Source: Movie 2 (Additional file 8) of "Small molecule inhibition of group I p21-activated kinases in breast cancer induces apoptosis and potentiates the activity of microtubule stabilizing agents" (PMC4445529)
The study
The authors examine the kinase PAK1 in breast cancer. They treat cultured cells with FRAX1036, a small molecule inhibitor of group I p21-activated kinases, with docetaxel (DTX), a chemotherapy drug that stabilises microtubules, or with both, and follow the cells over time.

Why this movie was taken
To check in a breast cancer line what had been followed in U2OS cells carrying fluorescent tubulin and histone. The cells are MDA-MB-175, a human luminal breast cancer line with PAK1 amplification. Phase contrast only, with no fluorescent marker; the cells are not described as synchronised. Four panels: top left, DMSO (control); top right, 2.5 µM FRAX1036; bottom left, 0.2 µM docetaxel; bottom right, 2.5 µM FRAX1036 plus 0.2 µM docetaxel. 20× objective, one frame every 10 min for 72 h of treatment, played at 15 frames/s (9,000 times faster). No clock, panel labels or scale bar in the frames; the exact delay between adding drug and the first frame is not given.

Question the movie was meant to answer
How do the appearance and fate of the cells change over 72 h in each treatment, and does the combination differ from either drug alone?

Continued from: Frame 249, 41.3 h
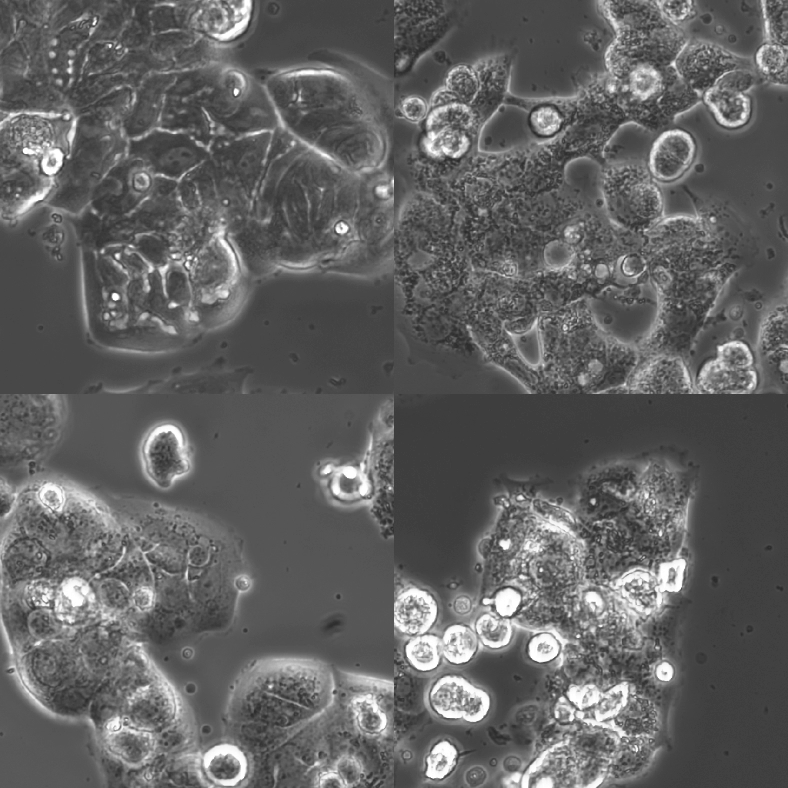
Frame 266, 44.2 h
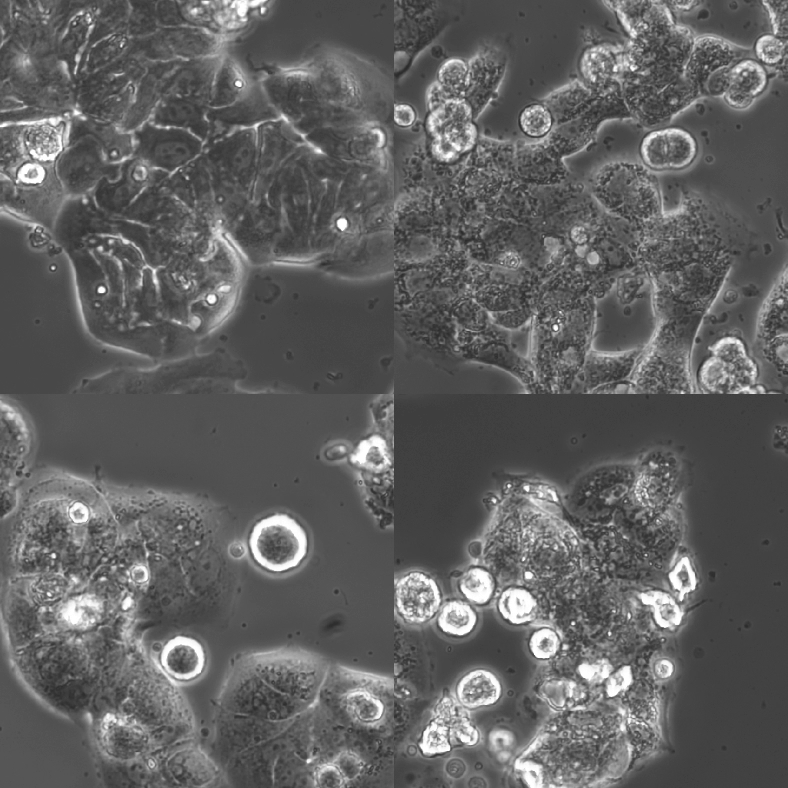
Under the combination, rounded cells at the notch interact rather than simply pile up. A compact, refractile body gains a surrounding rim by 42.3 h; a smaller cell tucked beneath it shows only as a tail by 42.7 h, then is no longer separate at 43.2 h, when one larger sphere contains a dark crescent. This fits one cell engulfing another, either clearing a dying neighbour or by entosis, which in MCF7 and other epithelial cancer cells starts with detachment and is driven by Rho/ROCK contractility [PMC12524069]. Overlap could look similar. The two-lobed body below was probably two cells: one rounds apart while the other joins its irregular neighbour in a granular, angular heap, either reattaching or dying. A second right-rim cell contracts into an angular body, while the island's centre flattens.

Under FRAX1036, the loose pair elongates by 43.7 h and its midline sharpens by 44.2 h. A partition this old points to two cells beginning to round apart rather than to new cytokinesis. Island cells largely close the upper gap.

Under docetaxel alone, an upper-rim cell blebs repeatedly and the lobe stays spread; the large sphere drifted in. Control cells stay cohesive as their refractile pockets shrink.

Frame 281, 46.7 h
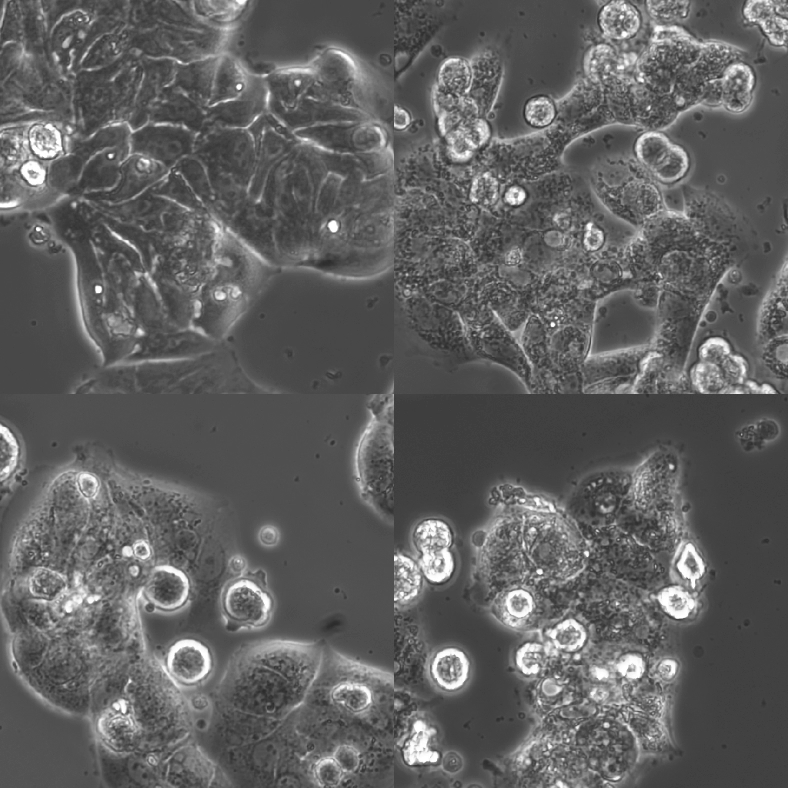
Docetaxel-treated cells now show both the start and the probable failure of division. A flat cell in the outer lobe pulls in its margin at 44.7 h and is a smooth sphere by 45.8 h. Rounding this fast fits mitotic entry, though detachment alone could look similar. Nearby, an irregular, blebbing cell that drifted in resolves into two lobes by 45.3 h, but these draw back into one knobbly body by 46.3 h. This suggests a cleavage furrow that regressed, as in slippage without a working spindle; two overlapping cells cannot be excluded.

Under FRAX1036, the loose pair's cleft deepens into two similar, still-joined lobes. Because the partition is many hours old, this looks like paired cells rounding apart, or a very slow separation of sisters, and says little about division here. The upper gap reopens and interior cells round.

Under the combination, the sphere that took in its neighbour still shows a ring inside it at 45-46.2 h, favouring a cell within a cell. Two loose spheres pair without either re-entering the island, and the angular heap condenses into a small, refractile mass, now more likely dying than reattaching. One angular rim body becomes rounder, while the tip cell stretches upward.

Control cells stay cohesive, their lower rim straightening under tension.

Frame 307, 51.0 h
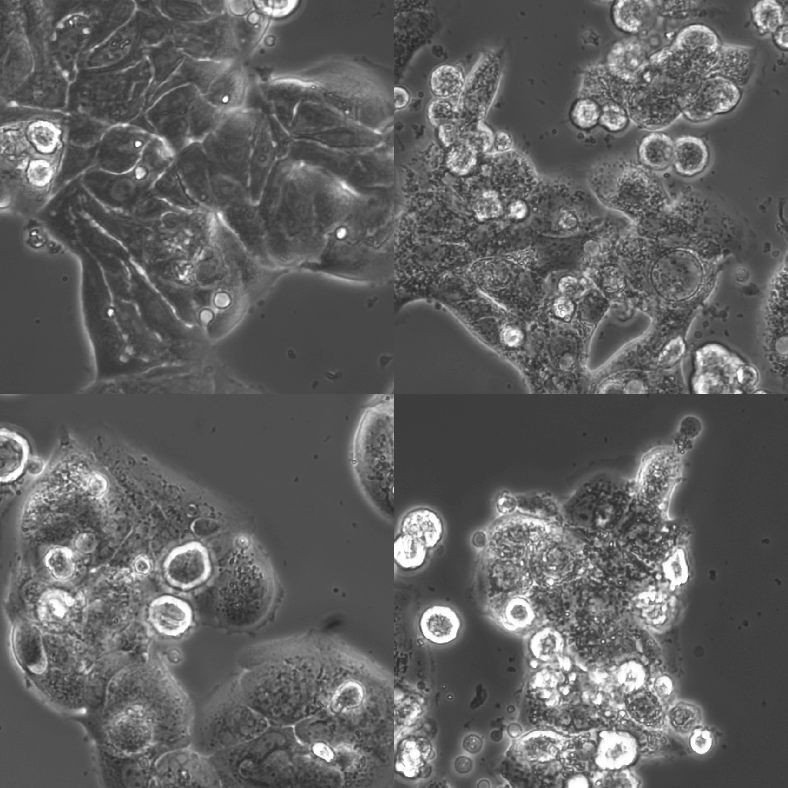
The docetaxel-treated cell that seemed to draw back from division now survives as one spread body: it flattens by 47.3 h, meets the outer lobe by 48.2 h and stays domed and granular beside it. No daughters separate, which strengthens the case for slippage. The nearby cell that rounded at 45.8 h is still a sphere after 5 h, fitting checkpoint arrest.

Under FRAX1036, the loose pair rounds apart into two similar spheres around 50-51 h, still touching at a small, clear contact that could be a remaining bridge or just adhesion. The upper bridge of the island tears between 49.5 and 50.3 h, and its cells contract into a detached clump, probably because tension outlasts adhesion.

Under the combination, one notch cell breaks up into a granular, vesicle-like cluster from 47.3 h, suggesting apoptosis. A right-rim sphere turns bubbly at 48.8 h and loses refractility, either dying or respreading. Compact bodies replace flat cells lower in the island, while the tip narrows into a column.

Control cells stay cohesive, and a bulging rim cell flattens.

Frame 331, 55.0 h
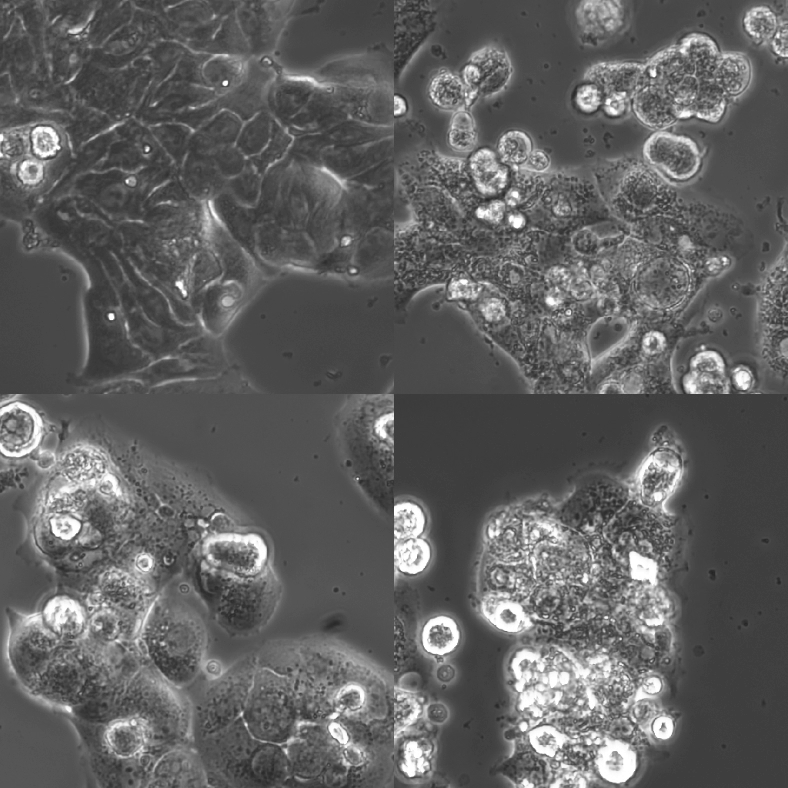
Docetaxel-treated cells now leave the rounded state without dividing. The sphere between the islands holds until 52.3 h, then flattens within about 40 min into one broad cell bridging their gap. Its neighbour elongates, indents and settles by 53.7 h as a single domed body against the outer lobe. This fits slippage after hours of arrest, although chromosomes remain invisible.

Under FRAX1036, the two loose spheres press together by 53 h and share one smooth, oval outline from about 54 h. They may be adhering tightly again, fusing, or reopening a bridge between sisters. The detached clump compacts into bulging lobes, so cell-cell contacts outlast substrate grip.

Under the combination, the bubbly right-rim cell flattens, favouring respreading, while its angular neighbour condenses further, probably dying. The tip column shortens into an oval, and the lower island thickens into a granular heap; loose spheres stay round.

Control cells stay flat and cohesive. Within their sheet one cell domes up at about 51.8 h, and by 53.2 h two small, similar cells lie there, probably a division.

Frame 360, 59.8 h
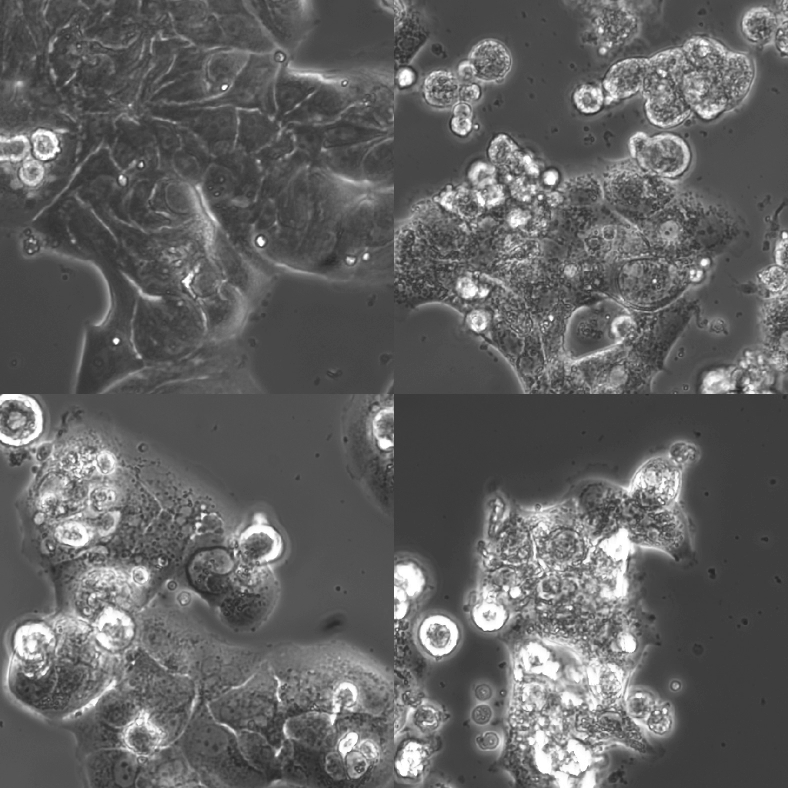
The combination island is being pulled inward between a few surviving anchor points. Its upper corner contracts away from a narrow projection that persists from about 57.3 h, the rim sags into concave arcs, and a dark strand peels off the opposite side from 55.8 h. Between 59.5 and 59.8 h the flank below the tip snaps inward, leaving the cell beneath the tip stretched to a pointed corner. This fits actomyosin tension on a sheet gripping the dish only locally; the point is probably a surviving adhesion rather than new spreading. The lower heap stays refractile and a loose sphere stays intact.

Under docetaxel alone, cells near the inter-island gap flatten into a more continuous sheet, but the domed body on the outer lobe reshapes and becomes a sphere with a bleb by 59.8 h. Its respreading was therefore not durable.

Under FRAX1036, one of the loose paired cells enlarges as the other shrinks to a small side lobe by 58-60 h, so contents may be passing across or one may be engulfing the other. Compact bodies accumulate at the island's rim, and its internal gap widens. Control cells remodel their borders without losing cohesion.

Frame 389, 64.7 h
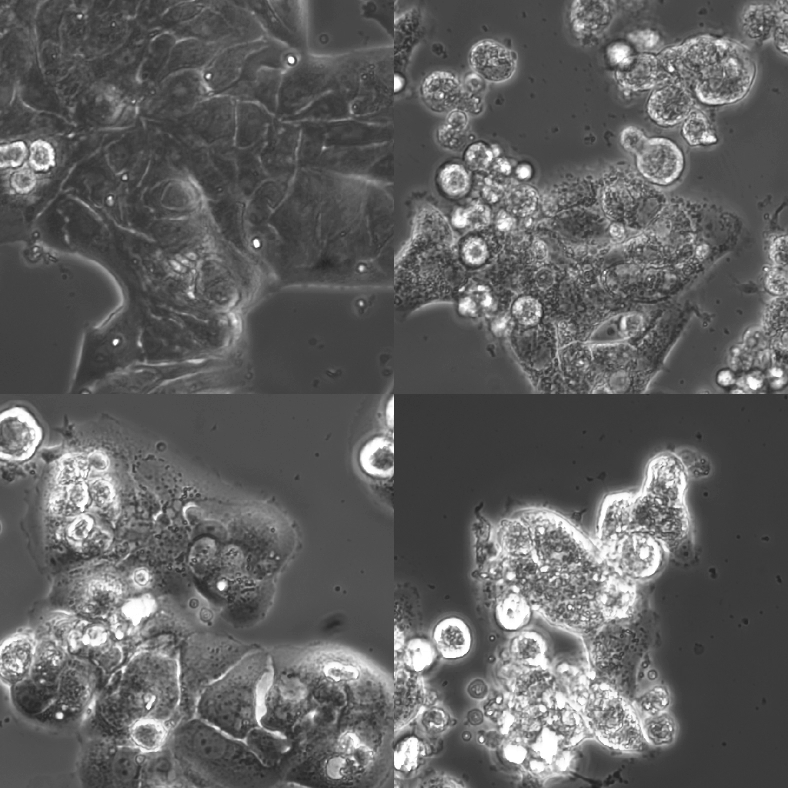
The combination island now tears at its middle. A gap between the upper sheet and the lower heap enlarges by 60.7-61.5 h beneath a thin side strand, which gives way by about 62 h, leaving the flatter opposite flank as the link. The upper sheet meanwhile breaks from its narrow anchor, which stays behind as residue, and its concave rim becomes a thick, convex edge by 61.5-62.3 h. Actomyosin tension probably outlasted adhesion to the dish and, here, some cell-cell contacts. The pointed corner below the tip shrinks back. Along the recoiled flank a granular cell draws up against the angular body at about 60.2 h and is a sphere by 61.5 h, when the angular body is no longer separate: contraction, arrest, uptake and early death all remain possible.

Under docetaxel alone, the sphere on the outer lobe flattens between 62.3 and 63.8 h and spreads a broad edge without visible daughters, so its rounding was reversible again.

Under FRAX1036, cells largely close the internal gap while rim bodies round up, and the loose pair remains one large sphere with a small side lobe. Control cells stay cohesive.

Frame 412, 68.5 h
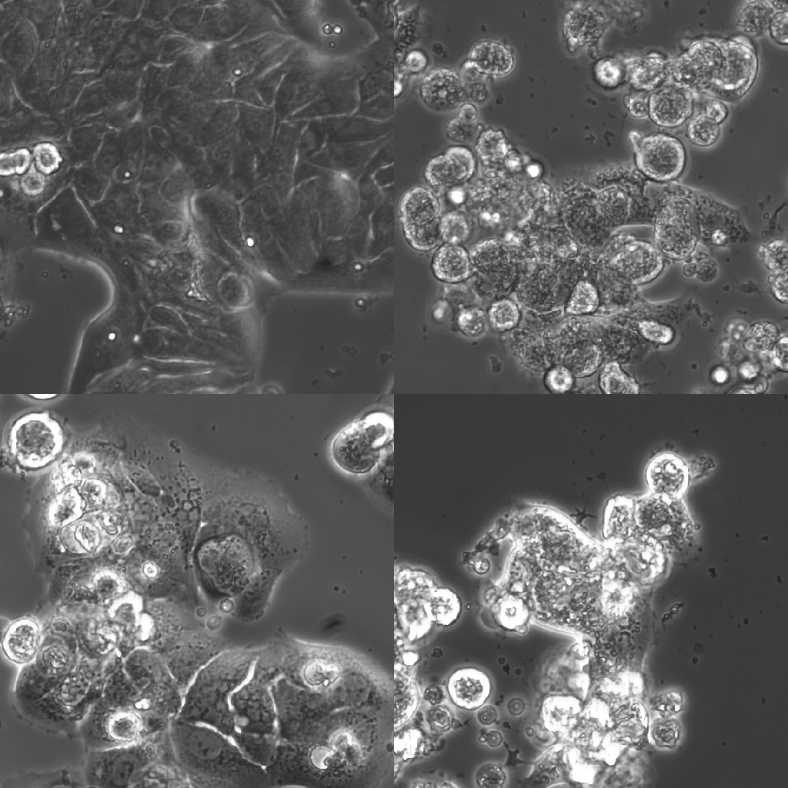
FRAX1036-treated cells now lose their spread state across much of the island. Its straight lower rim breaks into gaps by about 66 h, then interior and rim cells contract into domed, granular bodies by 67-68 h, while a thin patch still grips the dish. Widespread adhesion loss under actomyosin tension fits PAK1 inhibition better than synchronous mitosis, though death is not excluded. At the rim, two adjoining spread cells draw up together at about 67 h into one two-lobed body. The loose sphere keeps only a small side lobe, and its estimated volume is close to the sum of the two cells seen at 51-52.5 h, so the pair has probably merged or one has engulfed the other.

Under the combination, the upper sheet bends at its corner: a thin, hooked arm swings out by 66 h and stays above a concave rim, probably tissue left behind or tugged by retraction rather than a true lamella. The lower heap contracts into a compact, refractile mass, leaving a slender link. The tip cell rounds, but the sphere beneath it flattens, favouring reversible rounding over death.

Under docetaxel alone, the outer-lobe cell stays spread around one smooth dome, and the border pocket narrows to a seam. Control cells remain cohesive.

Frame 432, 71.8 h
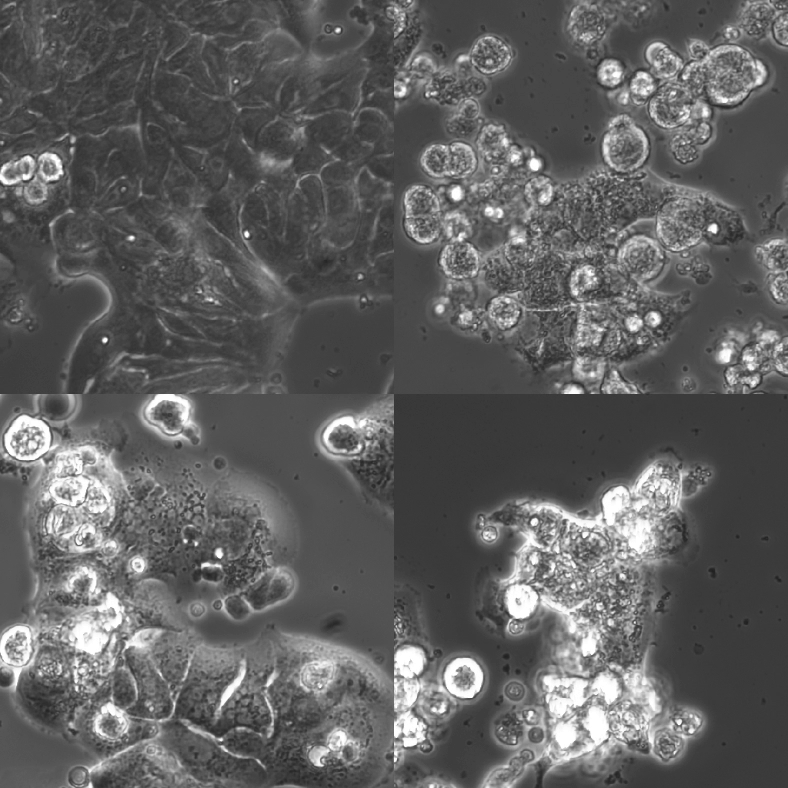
FRAX1036-treated cells partly regain their grip, so the retraction I described at 68.5 h was not terminal for all of them: several central domes flatten, and the lower island spreads a rounded edge by about 71 h. Two rim bodies with midlines have held their two-lobed form since about 67 h, when adjoining cells contracted, so they are probably tight pairs rather than new divisions.

Under the combination, the flank I saw as a slender link broadens into granular sheet, a faint skirt appears beside the rim sphere by 70.2 h, and the tip sphere becomes pointed by 71.3-71.8 h. Protrusion therefore persists, although the upper rim turns concave and the lower heap stays refractile.

Under docetaxel alone, the outer-lobe dome holds until about 71.2 h, then gives way within about 30 min to refractile vesicles and a smooth, lobed bulge, probably blebbing or early death.

Control cells stay cohesive. By the end, the combination has the most contracted island; docetaxel alone keeps broad, spread cells. Death rates cannot be judged from these fields.

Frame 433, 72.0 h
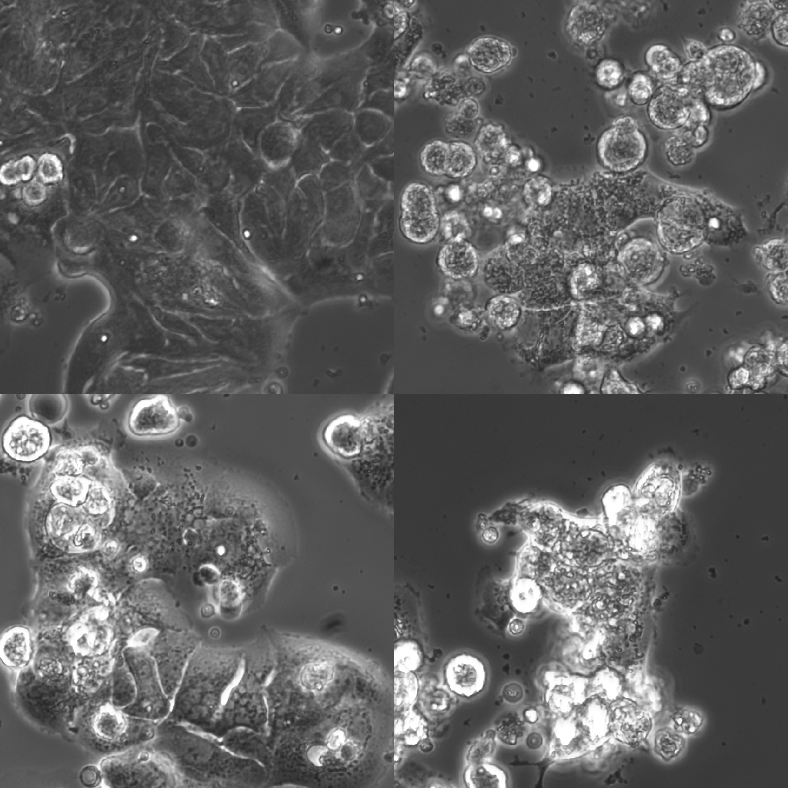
Under docetaxel alone, the outer-lobe cell pulls its bulge back in within one 10-min frame. The smooth, two-lobed protrusion at the rim is replaced by a compact granular body with a small cap, while the broad edge around it stays spread. Retraction this fast fits a bleb whose cortex has rebuilt actin and contracted with myosin, which takes a living cell, so my suggestion of early death is weakened. A loose body shifting on top could look the same.

Under FRAX1036, both paired rim bodies persist. The midline fades in one, as it has several times since 67 h, which fits a pair of cells turning against each other and gives no evidence of a furrow forming or regressing.

Under the combination, the contracted island barely changes, with its rim sphere and refractile heap intact. Control cells stay cohesive, and one inside the sheet shows a rounder outline, possibly the start of mitotic rounding. The movie ends with many fates unresolved.

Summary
MDA-MB-175 cells hold together as islands by balancing actomyosin tension against cell-cell contacts and grip on the dish. The treatments shift that balance and, with docetaxel, probably spindle function too. Control cells remain cohesive and join into a broad, flat sheet by 55-72 h. Under FRAX1036 alone, cells mostly stay spread at first and one divides about an hour after rounding (13.7-14.7 h), but gaps open from 12-13 h, a clump detaches around 50 h, and widespread rounding at 67-68 h is only partly reversed. Under docetaxel alone, individual cells round from about 8.5 h, several for 8-14 h, and cells flatten without visible daughters (19-23, 34, 47 and 52 h). This fits mitotic arrest and slippage, which compete with death in cells given antimitotic drugs [PMC3006339], though chromosomes are invisible; large, flat cells remain at 72 h. Under the combination, the lamella collapses by 7 h, compact bodies move to the margin at 35-38 h, and the island tears and contracts at 60-68 h. Some of its cells still respread, so the cells are not uniformly dead.

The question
The movie answers this partly. Appearance differs clearly: spread, non-refractile cells grow from roughly 44% to 84% of the control field, and fall from about 70% at 18 h to a third under FRAX1036. They dip to about a fifth and recover to about a third or more under docetaxel, and fall from over a third to a fifth under the combination, leaving a shrunken, refractile island. The combination differs from docetaxel alone in losing more spread area, and from FRAX1036 alone in contracting earlier (7-9 h) and more collectively. FRAX1036 alone also has a strong late effect, so synergy is not established. Fate is less clear: fragmentation suggests some apoptosis, but rounded cells often recover. One field per treatment, different starting cells, drifting bodies and no death or chromosome marker prevent comparing death rates.

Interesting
Spread cells given FRAX1036 grow coarser in texture, by about 40% from 9 to 44 h, then fall back by 68 h. Lysosomes, vacuoles or lipid droplets could accumulate. Confidence is low, because this field was already more granular than the control at the first frame and the docetaxel field was similar. Matched starting fields, LysoTracker, LC3 and lipid dyes, with PAK1 knockdown for comparison, would test it.

Under FRAX1036, a loose body with a midline visible on and off from about 27 h became two spheres at 50-53 h, then one large sphere with a small side lobe, of roughly their combined volume. A pair of cells probably merged, or one engulfed the other; sisters that never fully separated are also possible. Confidence is moderate that two bodies became nearly one, low for the cause. Two-colour membrane labels and histone imaging would test it.

Under the combination, a compact body and a smaller cell became one sphere (42.3-43.2 h) that still held a ring inside at 45-46 h, and earlier a sphere left a vacuolated cell at 6.5-7 h. These could be entosis, clearance of a dying neighbour, or escape from a host. Confidence is low. Two-colour mixing, confocal imaging and ROCK inhibition would separate engulfment from overlap.

